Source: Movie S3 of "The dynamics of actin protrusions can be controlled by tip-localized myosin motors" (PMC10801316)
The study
The authors examine MYO3A, a class III myosin found in inner ear hair cell stereocilia, and H442N, a mutation in its motor domain associated with hearing loss. They use purified-protein motor assays and expression in cultured cells, where filopodia serve as a model for actin protrusions.

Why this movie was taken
It is the mutant example of live filopodia imaging; a companion movie shows wild type. A COS7 cell was transfected with MYO3A H442N lacking the kinase domain and carrying an N-terminal GFP tag, and imaged about 24 h later by TIRF microscopy, which shows only what lies near the coverslip. Green is the GFP-tagged myosin; actin is not labelled. The red circles, line and number 1 are a manual track added with MtrackJ, not fluorescence. Single panel. Original imaging was 1 frame per 10 s; the file has 60 frames but only about 10 distinct images, and no clock is printed. Scale bar 1 µm.

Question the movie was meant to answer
Where is the mutant myosin signal over time, and how, if at all, does the tracked filopodium change in position and length, and at what speed?

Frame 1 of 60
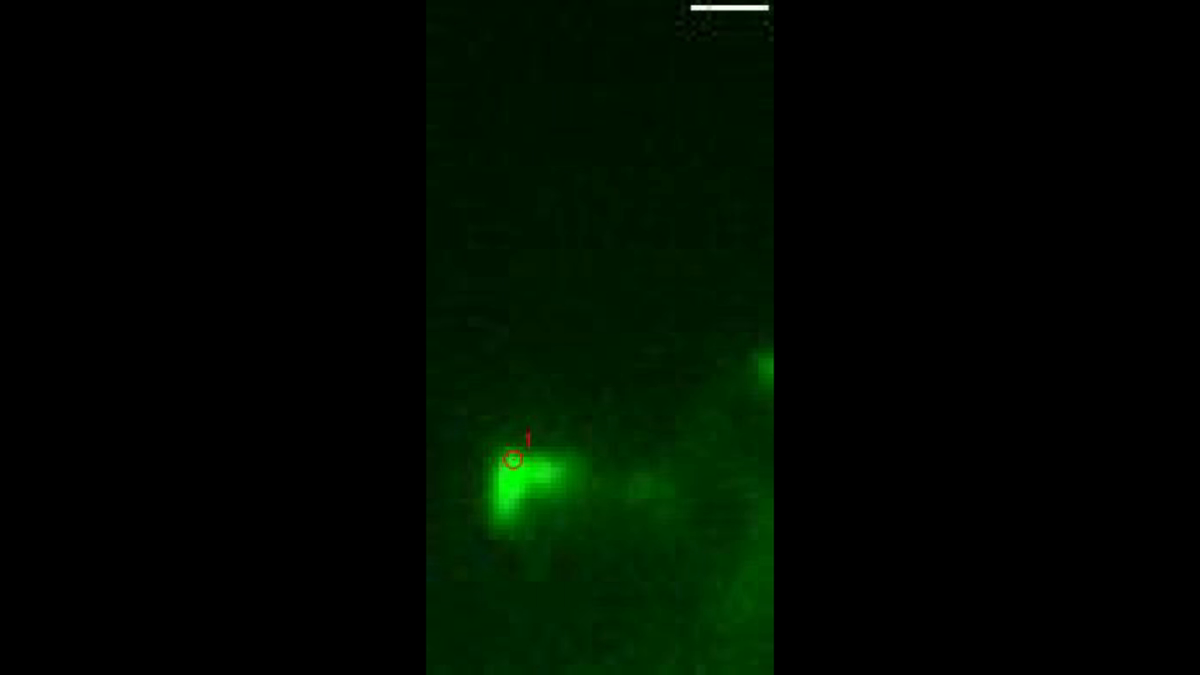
We are looking at the edge of a COS7 cell making filopodia, thin membrane fingers cored by parallel actin bundles whose fast-growing barbed ends face the tip. In general, a filopodium lengthens when actin assembly at its tip outpaces the rearward flow of the bundle. MYO3A is known to walk toward barbed ends, so it collects at tips, where it can promote elongation, much as it works in stereocilia. Removing its kinase domain relieves the autophosphorylation that dampens the motor. The test is whether motors carrying H442N still reach the tip, and how a filopodium carrying them advances.

Here the GFP-tagged mutant is already strongly concentrated in one bent patch, with two arms each about 1 µm long. Only faint signal runs from it back toward the dim, broad signal that is probably the cell body. That steep contrast suggests the mutant can still accumulate far out on a protrusion, probably at its tip, although unlabelled actin leaves the shaft and its polarity inferred. The bend could be a curved or folded tip, or two neighbouring tips merged by the resolution limit. A second small accumulation lies nearer the cell margin. The track starts at the patch's outer corner; one frame cannot show movement.

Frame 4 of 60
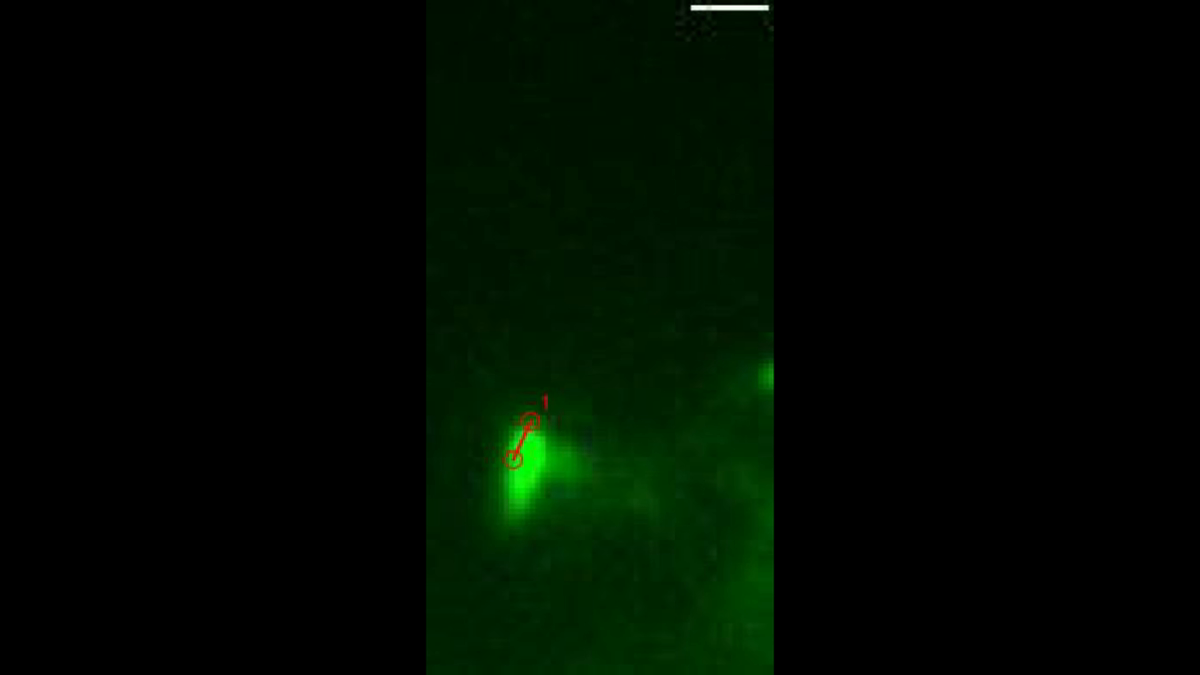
The mutant myosin stays concentrated in the distal patch while that patch extends at one end, so H442N motors keep their place on a structure that is moving. The track gains its first step, about 0.55 µm, but its first mark lay slightly inside the signal. The signal edge itself moves about 0.35 µm, so if this is one 10 s acquisition the end advanced at roughly 35-55 nm/s. The opposite end follows by only 0.1-0.2 µm, so the patch has both shifted and lengthened slightly. Its path runs mostly along the cell edge, not straight out from it.

Actin assembly at a tip, with myosin walking to keep up, would produce this, but a filopodium swinging sideways could too. With actin unlabelled, the step is tip displacement and not yet proof of elongation.

The arm pointing toward the cell has dimmed. Its motors may have moved into the advancing arm, or that segment may have lifted out of the thin TIRF layer. The faint signal toward the cell body remains weak, so the steep distal enrichment persists.

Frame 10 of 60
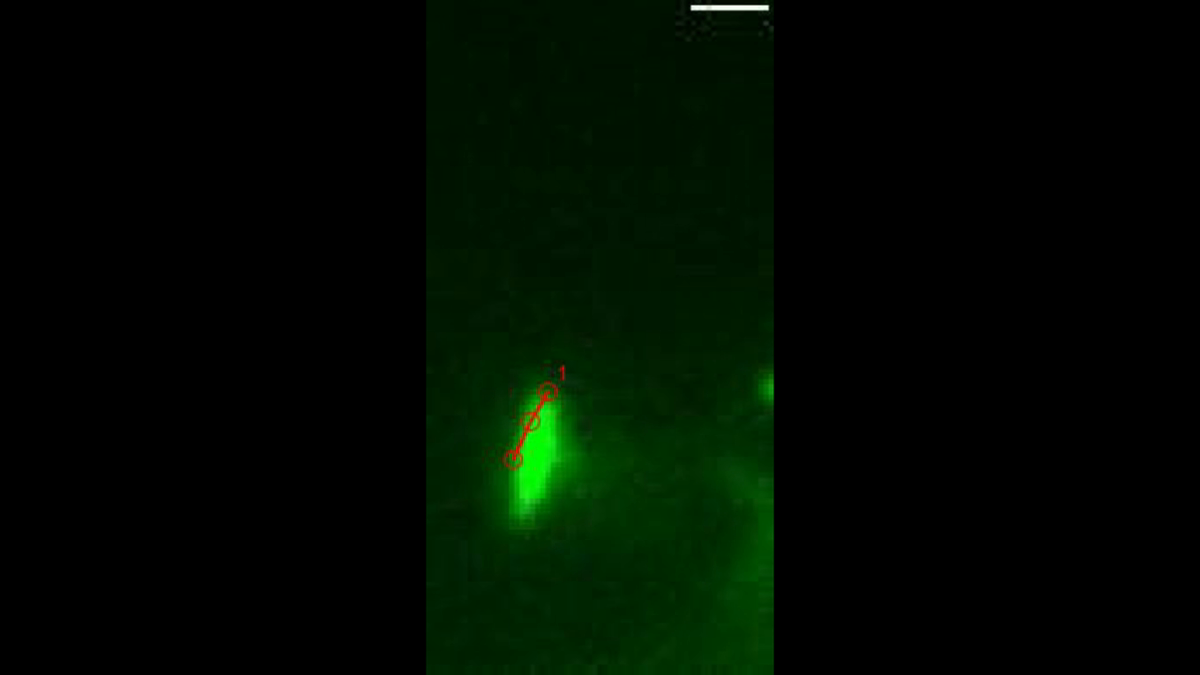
The filopodium's tip region keeps advancing, with the H442N motors still packed into it. The tracked end moves another 0.45 µm or so in nearly the same direction. If this is again one 10 s acquisition, that is about 45 nm/s, similar to the first step, for a total of about 1 µm.

This time the trailing end barely shifts, so the myosin-rich zone stretches from roughly 1.2 to 1.7 µm. That favours extension over a sideways swing, which should have carried both ends along. Actin assembly at the tip is the likely driver, with motors holding their place at the front while others remain along the distal shaft. The zone's length is not the filopodium's length, however, since the base is still unseen.

The arm facing the cell has nearly vanished and the patch is now almost straight, so a bent tip straightening, or more of it settling into the TIRF layer, could account for part of the gain.

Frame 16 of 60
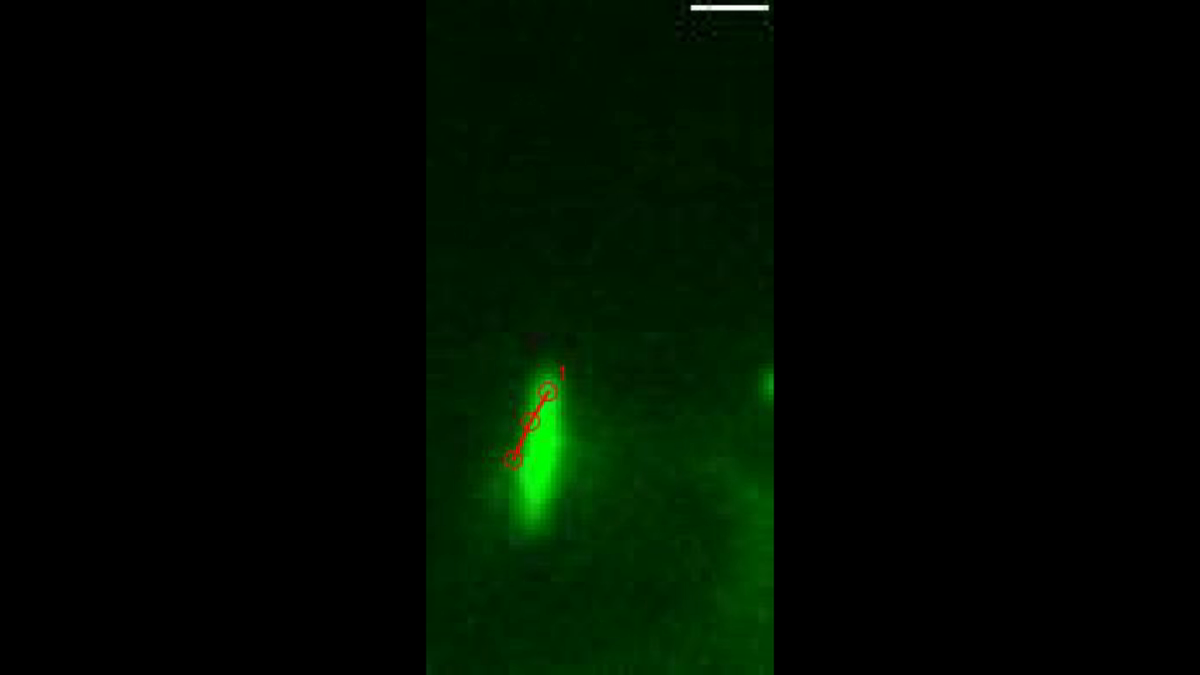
The filopodium's myosin-rich zone is still lengthening at its leading end, at close to the earlier pace. The signal edge advances about 0.3 µm while the trailing end hardly moves along the axis, so the zone grows from about 1.7 to about 2 µm. If this is one acquisition, that is about 30 nm/s, only slightly below the 35-40 nm/s that the signal edge covered in each of the earlier steps. The track has gained no point, so this is my estimate from the signal edge, not a measured step.

Growth from one end again fits tip assembly, with the H442N motors reaching the new segment, though more dimly than the core behind it. The trailing end also shifts slightly sideways, toward the cell, leaving the zone straighter and nearly parallel to the cell edge. Some of the gain could therefore be a flexible protrusion straightening or settling against the coverslip. The mutant still fills the whole zone and does not condense into a tip spot, perhaps because motors line the distal shaft or neighbouring tips overlap.

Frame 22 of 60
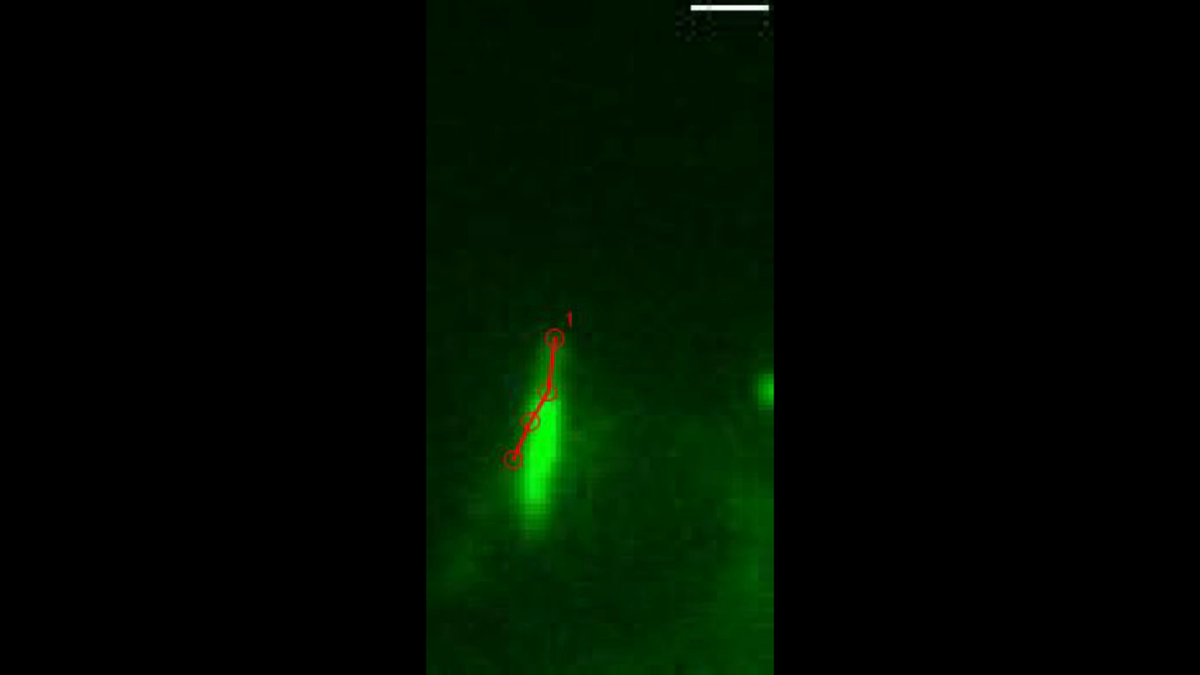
The filopodium pushes out again, but most of its H442N myosin is now lagging behind the advancing end. The track gains about 0.7 µm, for a total path near 1.7 µm. The signal had already passed the last track point in the previous image, so this step probably covers two acquisitions. That gives about 35 nm/s, in line with the steady advance of the signal edge so far.

The step follows the protrusion's own axis while the rear end stays put, and the myosin-containing zone reaches roughly 2.5 µm. This strengthens the case for elongation by tip actin assembly over a sideways swing.

The leading segment is faint and tapering, dimmer than the front of the zone was one image earlier, while the dense pool behind it keeps its front in place and is slightly narrower. This weakens my earlier reading that motors stay packed at the front. Perhaps the tip is outrunning a slow or loosely retained mutant motor pool, with only some motors entering the new segment. Alternatively, the tip may be thinner or lifted partly out of the TIRF layer.

The separate accumulation near the cell margin brightens without any net move outward; the image edge cuts it off, so myosin arriving there cannot be told from the structure sliding into view.

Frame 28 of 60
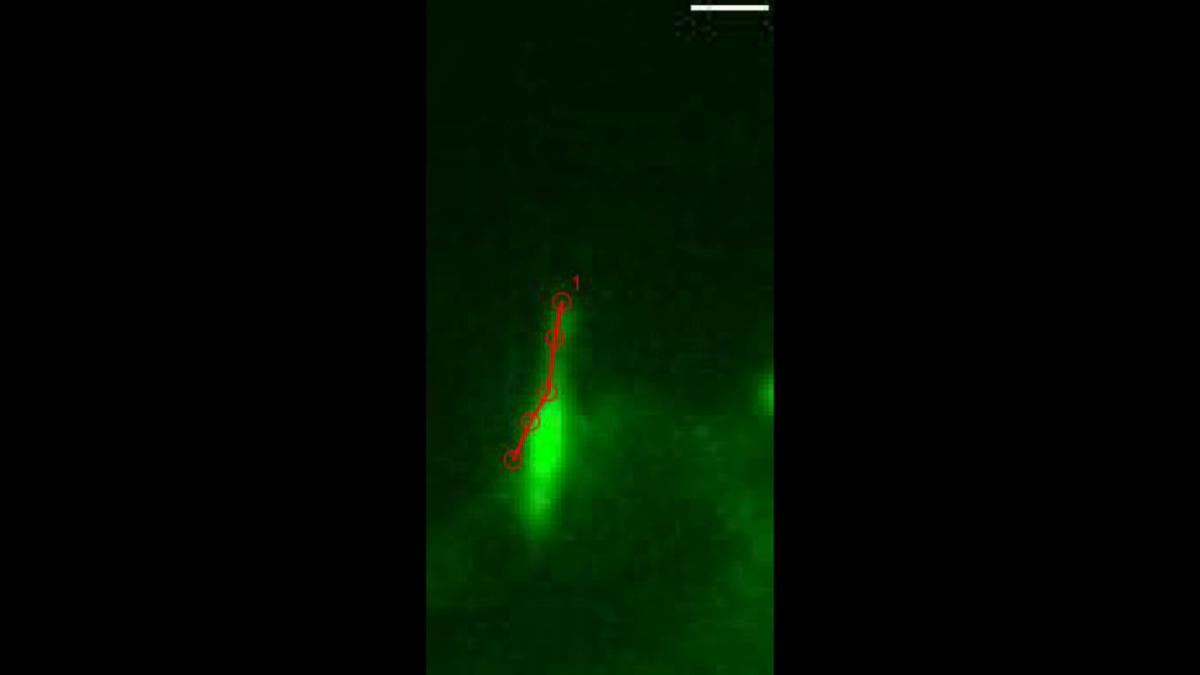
The filopodium keeps elongating while its main pool of H442N myosin stays put. The track gains about 0.5 µm along the same axis, roughly 48 nm/s if this is one 10 s acquisition, for a total path near 2.2 µm. The rear end of the signal stays fixed, so the myosin-containing zone now spans about 3 µm, further evidence for extension by tip actin assembly rather than swinging.

The dense pool's front edge has not advanced, and the gap to the tip has widened from about 0.7 to 1.2 µm. That supports lagging motors, although a faint, slightly stronger signal just behind the new tip suggests that some mutant motors keep up. The pool's rear has dimmed; motors may be leaving it forward or detaching, though bleaching or lifting from the TIRF layer could contribute.

Diffuse signal has risen on the filopodium's cell-facing side, perhaps thin cell margin spreading into the TIRF layer.

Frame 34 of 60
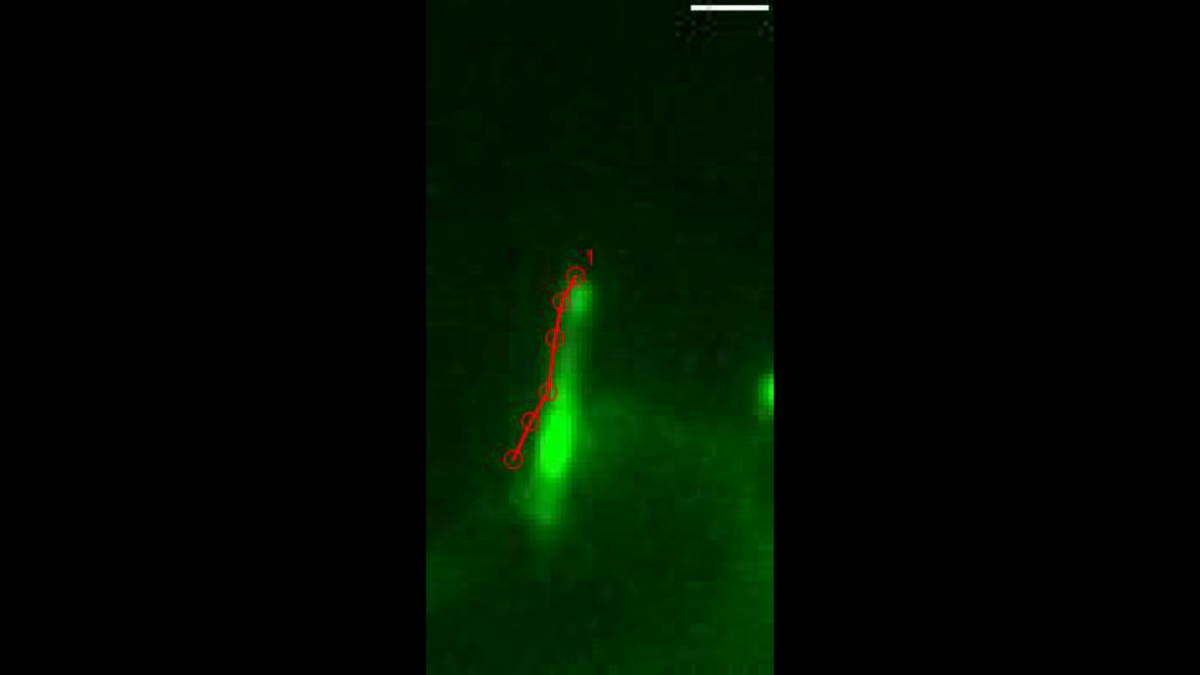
The filopodium is still extending, and H442N myosin now forms a distinct spot at its advancing tip, joined by a faint shaft to the larger pool behind. The track gains about 0.37 µm, roughly 37 nm/s if this is one 10 s acquisition, for a total path near 2.5 µm. The shaft also leans slightly toward its cell-facing side, so a little of that step is swing.

The weak signal behind the previous tip has brightened and moved forward with it. I therefore need to temper my earlier lagging-motor reading: the main pool lags, but some mutant motors can stay with the growing end. More motors probably walked up the shaft and were retained at the barbed ends, although the tip settling deeper into the TIRF layer would also brighten it.

The main pool's front has crept forward by about 0.2 µm, and its rear has dimmed further. That fits slow net movement toward the tip, but no packets are seen crossing the shaft, and bleaching or detachment could contribute to the dimming.

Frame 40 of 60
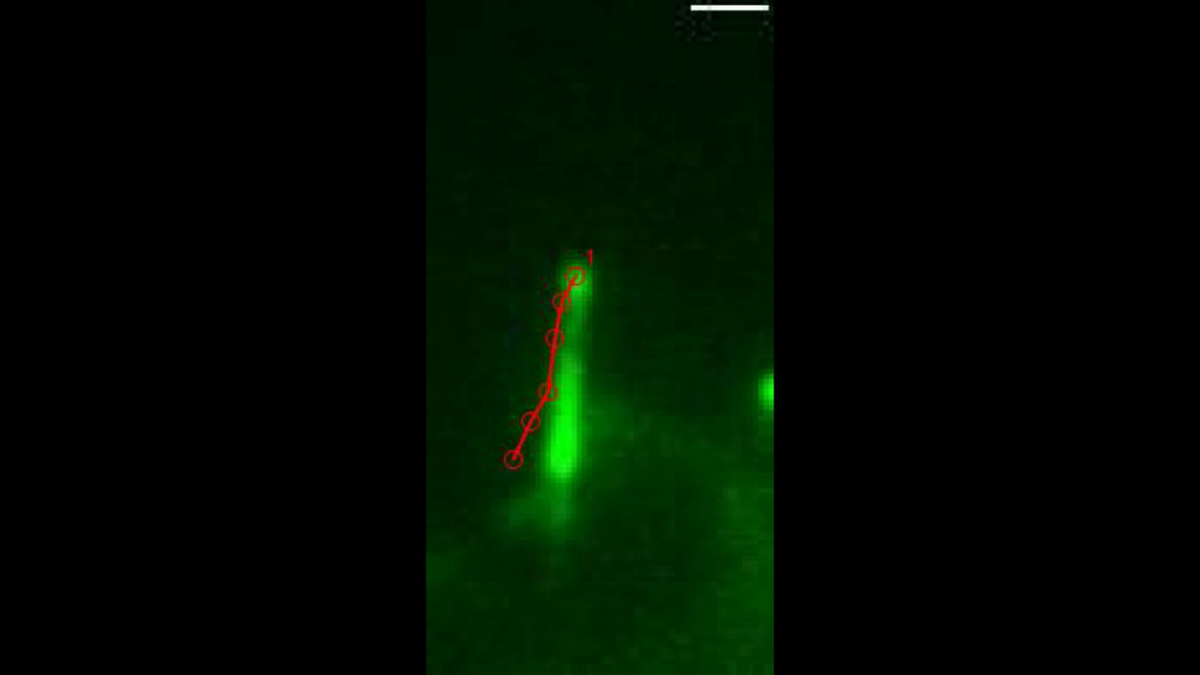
The H442N myosin pool behind the tip is evening out along the shaft, without surging forward. Its front gains only about 0.1-0.2 µm while the rear of its dense part stays nearly fixed and the dim signal behind that fades further. Slow net motor movement toward the barbed ends, at an apparent 10-20 nm/s if this is one 10 s acquisition, would explain the creep. So the pool is slow or intermittent, not stuck. More of the shaft settling into the TIRF layer could mimic the spread, and the pool's total signal has begun to fall, so some motors are probably detaching, bleaching or moving on.

The tip spot persists and brightens slightly. Its centre moves outward by about 0.1 µm and its leading edge by about 0.25 µm, so the tip gains roughly 10-25 nm/s, slower than in the previous two steps. No track point is added, so this is my estimate from the signal. The gap between pool and tip stays much the same. The filopodium is probably still extending by tip actin assembly, while its shaft straightens and shifts slightly toward the cell. A faint patch beside its rear may be membrane or another protrusion.

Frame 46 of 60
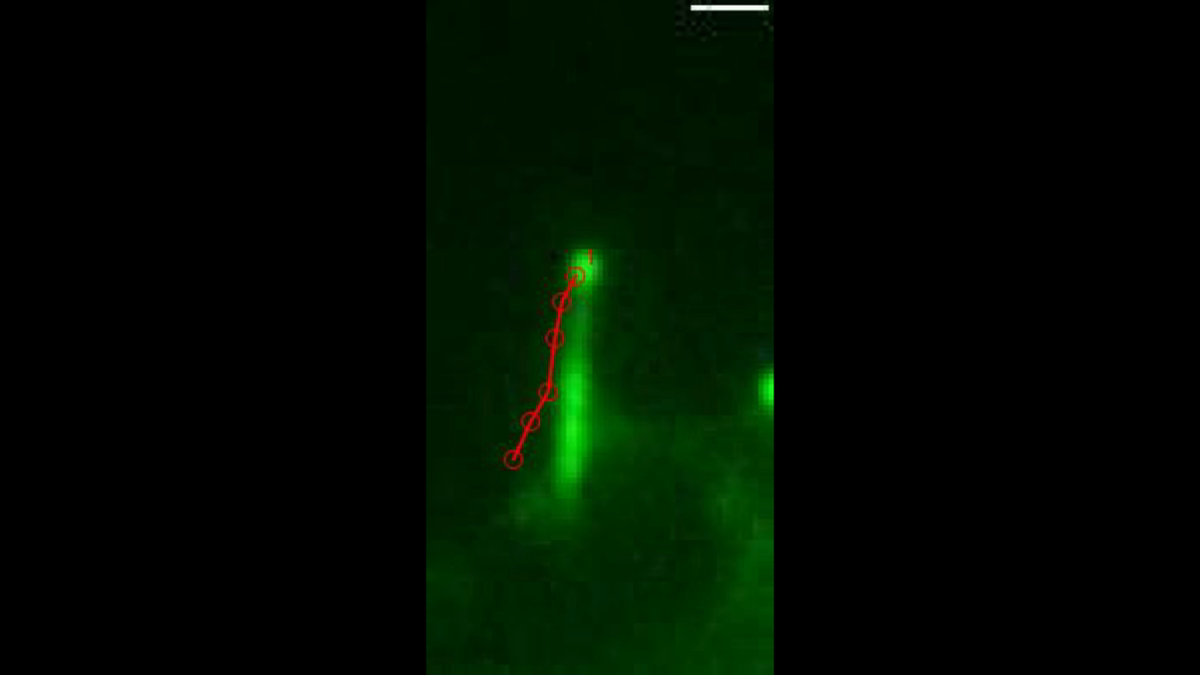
The H442N myosin is building up at the filopodium's tip while the larger pool behind it thins. The tip spot is brighter and broader, and the pool has lost its intense rear core, becoming dimmer and more even along its length. Net motor movement toward the barbed ends, with retention at the tip, could feed the spot, but it cannot be the pool's main fate here: the signal gained by tip and outer shaft is at most about a fifth of what the pool lost. Most of that loss therefore needs detachment, bleaching or a shaft rising from the TIRF layer. Bleaching alone would not brighten the tip, but a tip settling deeper into the TIRF layer would.

The tip spot moves outward by about 0.2-0.3 µm, or 20-30 nm/s if this is one 10 s acquisition, so extension continues at a slower pace than the 40-50 nm/s seen as the faint segment lengthened. No track point is added, so this is my estimate. The shaft and pool also shift about 0.1 µm toward the cell, so some tip displacement is swing.

The pool's front does not advance further, so its forward creep along the shaft looks intermittent.

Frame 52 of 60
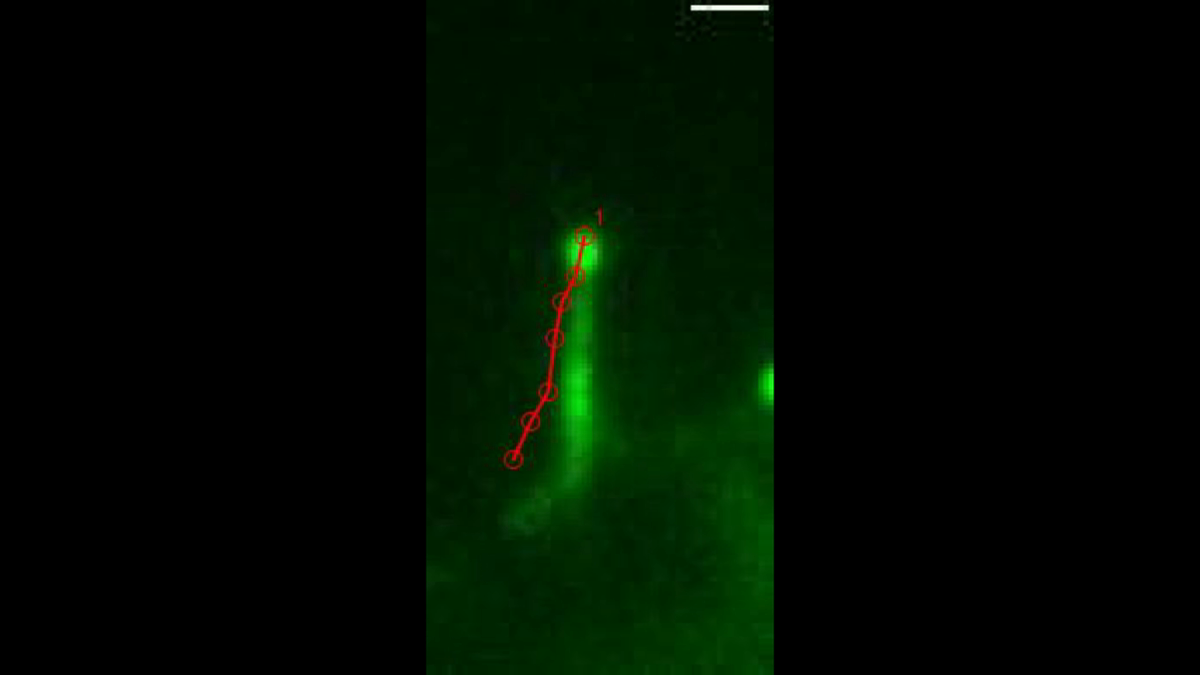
The filopodium is still extending slowly, and H442N myosin stays concentrated at its tip as the rear pool drains. The tip spot moves out another 0.2 µm or so, about 20 nm/s if this is one 10 s acquisition. The new 0.53 µm track step probably covers three acquisitions (about 18 nm/s), confirming the slower pace. The path now totals about 3 µm, averaging roughly 34 nm/s over some 90 s.

The pool's rear has dimmed, leaving a shorter core, while the shaft between pool and tip has brightened. That fits motors spreading toward the barbed ends: tip and outer shaft together gain roughly half of what the pool loses in this step, the best transfer evidence so far, though no discrete packet is resolved. Detachment, bleaching or changed depth in the TIRF layer could account for the rest.

Faint signal now curves from the pool's rear into the dim patch beside it, pointing away from the cell, while a diffuse band from the cell meets the filopodium along its side, well ahead of that rear end. The attachment may therefore lie partway along the visible shaft, and the curved end may be a loose end or a neighbouring protrusion. The filopodium's true length remains uncertain.

